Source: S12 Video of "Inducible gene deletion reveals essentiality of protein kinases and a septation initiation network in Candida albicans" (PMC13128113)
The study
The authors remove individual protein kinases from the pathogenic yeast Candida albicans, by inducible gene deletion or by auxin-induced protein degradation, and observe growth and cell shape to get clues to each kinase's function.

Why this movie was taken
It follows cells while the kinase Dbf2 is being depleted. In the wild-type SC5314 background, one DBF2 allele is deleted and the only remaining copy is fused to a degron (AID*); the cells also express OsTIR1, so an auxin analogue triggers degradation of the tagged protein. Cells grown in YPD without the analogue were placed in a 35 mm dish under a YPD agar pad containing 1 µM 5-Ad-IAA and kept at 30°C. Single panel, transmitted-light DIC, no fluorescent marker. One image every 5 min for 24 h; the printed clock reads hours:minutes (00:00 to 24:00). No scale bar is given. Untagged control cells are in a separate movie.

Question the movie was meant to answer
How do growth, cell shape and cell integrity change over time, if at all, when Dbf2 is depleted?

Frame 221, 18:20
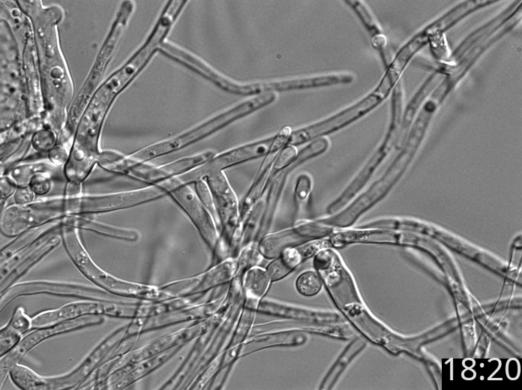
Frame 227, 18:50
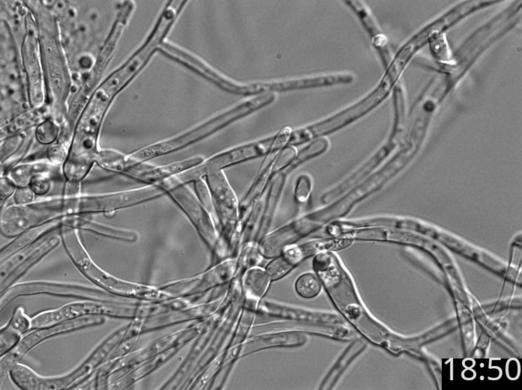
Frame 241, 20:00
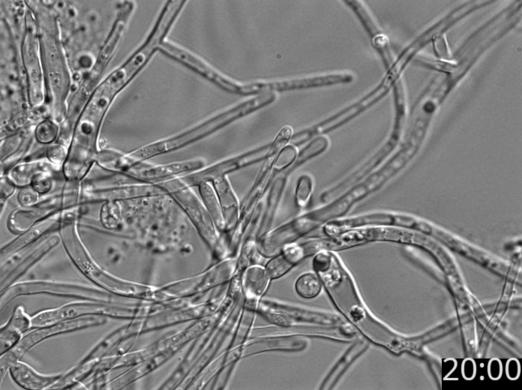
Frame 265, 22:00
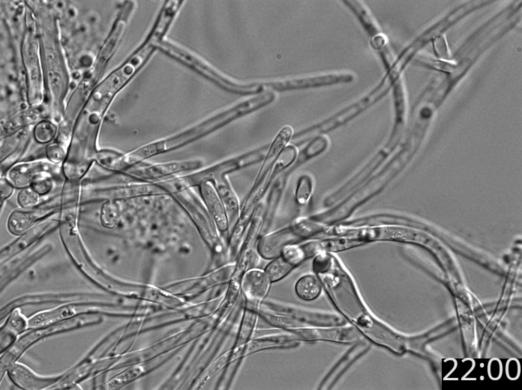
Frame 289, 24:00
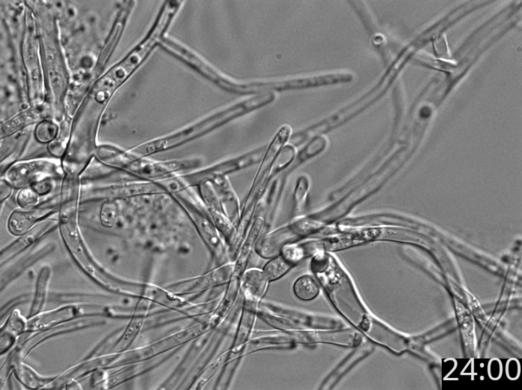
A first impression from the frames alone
The bulges that precede bursting may be failed buds with defective wall rather than passive herniations. Seen: one flank bulge swells for about 25 min before collapse at 18:45; the other grows from about 18:40 into a round balloon by 19:15. After rupture, the second leaves a wrinkled, bounded sac attached to the tube that persists to 24:00. Inference: a membrane-only herniation would not be expected to keep a rim for over four hours, so the sac probably carried some wall. The swellings could be new isotropic growth sites without proper wall reinforcement. Known from budding yeast: mutants with weak cell-wall-integrity signalling can lyse at growing buds. This would place lysis at renewed growth rather than at worn old wall.

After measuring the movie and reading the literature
Two fungal filaments balloon sideways before bursting
In one movie of Candida filaments starved of the kinase Dbf2, two filaments push a round balloon out of their side for about half an hour and then burst; in one of the two the filament shrinks as the balloon grows, which suggests contents squeezed out through a weak spot rather than a new bud, but no wall stain exists to settle it.

The tests that would decide this question, a wall stain, a polarity marker and osmotic support, do not exist for these late hours. What follows ranks explanations; it does not prove one.

Candida cells depleted of Dbf2 grow as long tubes without septa, and late in the movie some burst. Two of two reported flank swellings are real. The upper flank is smooth until 18:05, its wall line is interrupted at 18:10, a dome stands at 18:15 and the tube collapses by 18:45. The lower one starts as a kink at 18:40, reaches about 25 px at 19:15, bursts by 19:20 and leaves a rimmed sac until 24:00. Two other collapses, at frames 210 and 212, showed no bulge in the views examined, but I did not locate where those tubes broke, so bulging is not shown to be the general route.

The failed-bud reading is not supported, though not excluded. The strongest evidence against it comes from one event of two: the upper tube holds 25.0-25.2 px, then loses about 15% of its width as the bulge grows, while a control tube stays at 13.8-14.0 px. Growth would not require the parent to shrink; squeezing contents out would. The lower tube did not narrow before bursting. Its neck, however, stayed about 10-12 px while the balloon widened. The one normal branch examined bends out without an evident neck and elongates at once.

Several measurements do not help. The upper bulge's rim is fainter than the adjacent wall, but so is a normal branch tip, and both bulge rims gain contrast as they grow. The wall-line gap may be DIC shading. A lasting rim does not prove new wall, since released bodies and a sac in the orf19.193 movie last too.

I put local wall failure with herniation at about 60%, a failed bud at 20%, and stretching of thinned wall at 18%. Fission yeast with weak walls offer a precedent: turgor pushes cytoplasm through a hole, probably with some wall around it. The reader's narrower idea, that the sac carried some wall, remains open.

Slow swelling before a burst recurs once in the orf19.193 movie and was not recognised in two others, which were only sampled. The control ends at 10 h. The source paper reports lysis in related mutants; Fig 8B skips the bulge interval and its calcofluor stops at 8 h. What remains new is the time course of two balloons, a modest case of a known kind.

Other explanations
1. Failed bud or branch with defective wall (first reader), about 20%. For: gradual growth, round shape, lasting rim, strong rim in bulge 2, no narrowing of tube 2. Growth speed and rim contrast do not exclude it. Against: the one true branch examined (f93-107) bends the wall outward without an evident neck and elongates at once (n = 1, younger tube), and tube 1 lost width as bulge 1 grew. Polarity was not tested.
2. Ductile ballooning of thinned existing wall, no true hole, about 18%. For: kink before the dome in bulge 2, sac about 20 px after 24.5 px before rupture, lasting rim. Against: abrupt wall ends at the neck. It shares turgor as the driver with the main explanation and DIC cannot cleanly separate them.
3. Imaging artefact (focus, drift, passing tube), about 2%. Against: unchanged control tube width in f212-225 and debris after collapse.
A lasting rim does not prove new wall: rounded bodies released at f226 also stay visible (a check and supplied stills), and a sac in S14 seen whole within one 5-min interval also lasts, though slow growth along the optical axis from the bright spot seen there earlier is not excluded.

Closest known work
Nearest: PMC3892166 (opened, passages). Fission yeast pck2-delta cells with weak walls, in osmotically stabilised medium, form cytoplasmic protrusions through a hole in the wall by turgor; the authors think some wall is likely present round them. Same: necked round protrusion attributed to local rupture, with possible partial wall. Different: species, gene, sorbitol, repeated protrusion and survival. What is left as new here: the time course of two sideways balloons that end in bursting in septation-kinase-depleted C. albicans hyphae; the mechanism is not new and not tested.
PMC4557417 (opened, passages): C. albicans chs2 chs8 mutants lose integrity in early polarised growth; lysed tips with caspofungin. Same organism, wall failure; different sites, scored by propidium iodide.
PMC13128113 (source, opened): lysis of related mutants, route not described in the passages read.
Not opened, openings in search results only: PMC3804505, PMC10971303, PMC5995815 (SIN/MEN); PMC2894943, PMC8703914 (budding-yeast wall integrity).

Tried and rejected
Growth rate as discriminator: rejected, live tips and the control branch extend at comparable or higher speed. Rim faintness as a sign of missing wall: withdrawn, the normal branch tip is fainter than its parent wall too, and adjacent wall in tube 1 is near saturation. Persistence of the sac as proof of wall: rejected. A dark line crossing tube 2 at f226 as a septum: rejected, it shifts by f227 and is gone by f228. Frame-difference detector: responds to the known bursts (f226, f233) but also to tube movement, so used for candidates, not counts. Fits at f226-227 and tracking on rows 30-34 after f221 discarded. Not done: wall-gap measurement on the normal branch, parent-tube width during normal branching, exhaustive count of bursts in S8, S10 and S14.

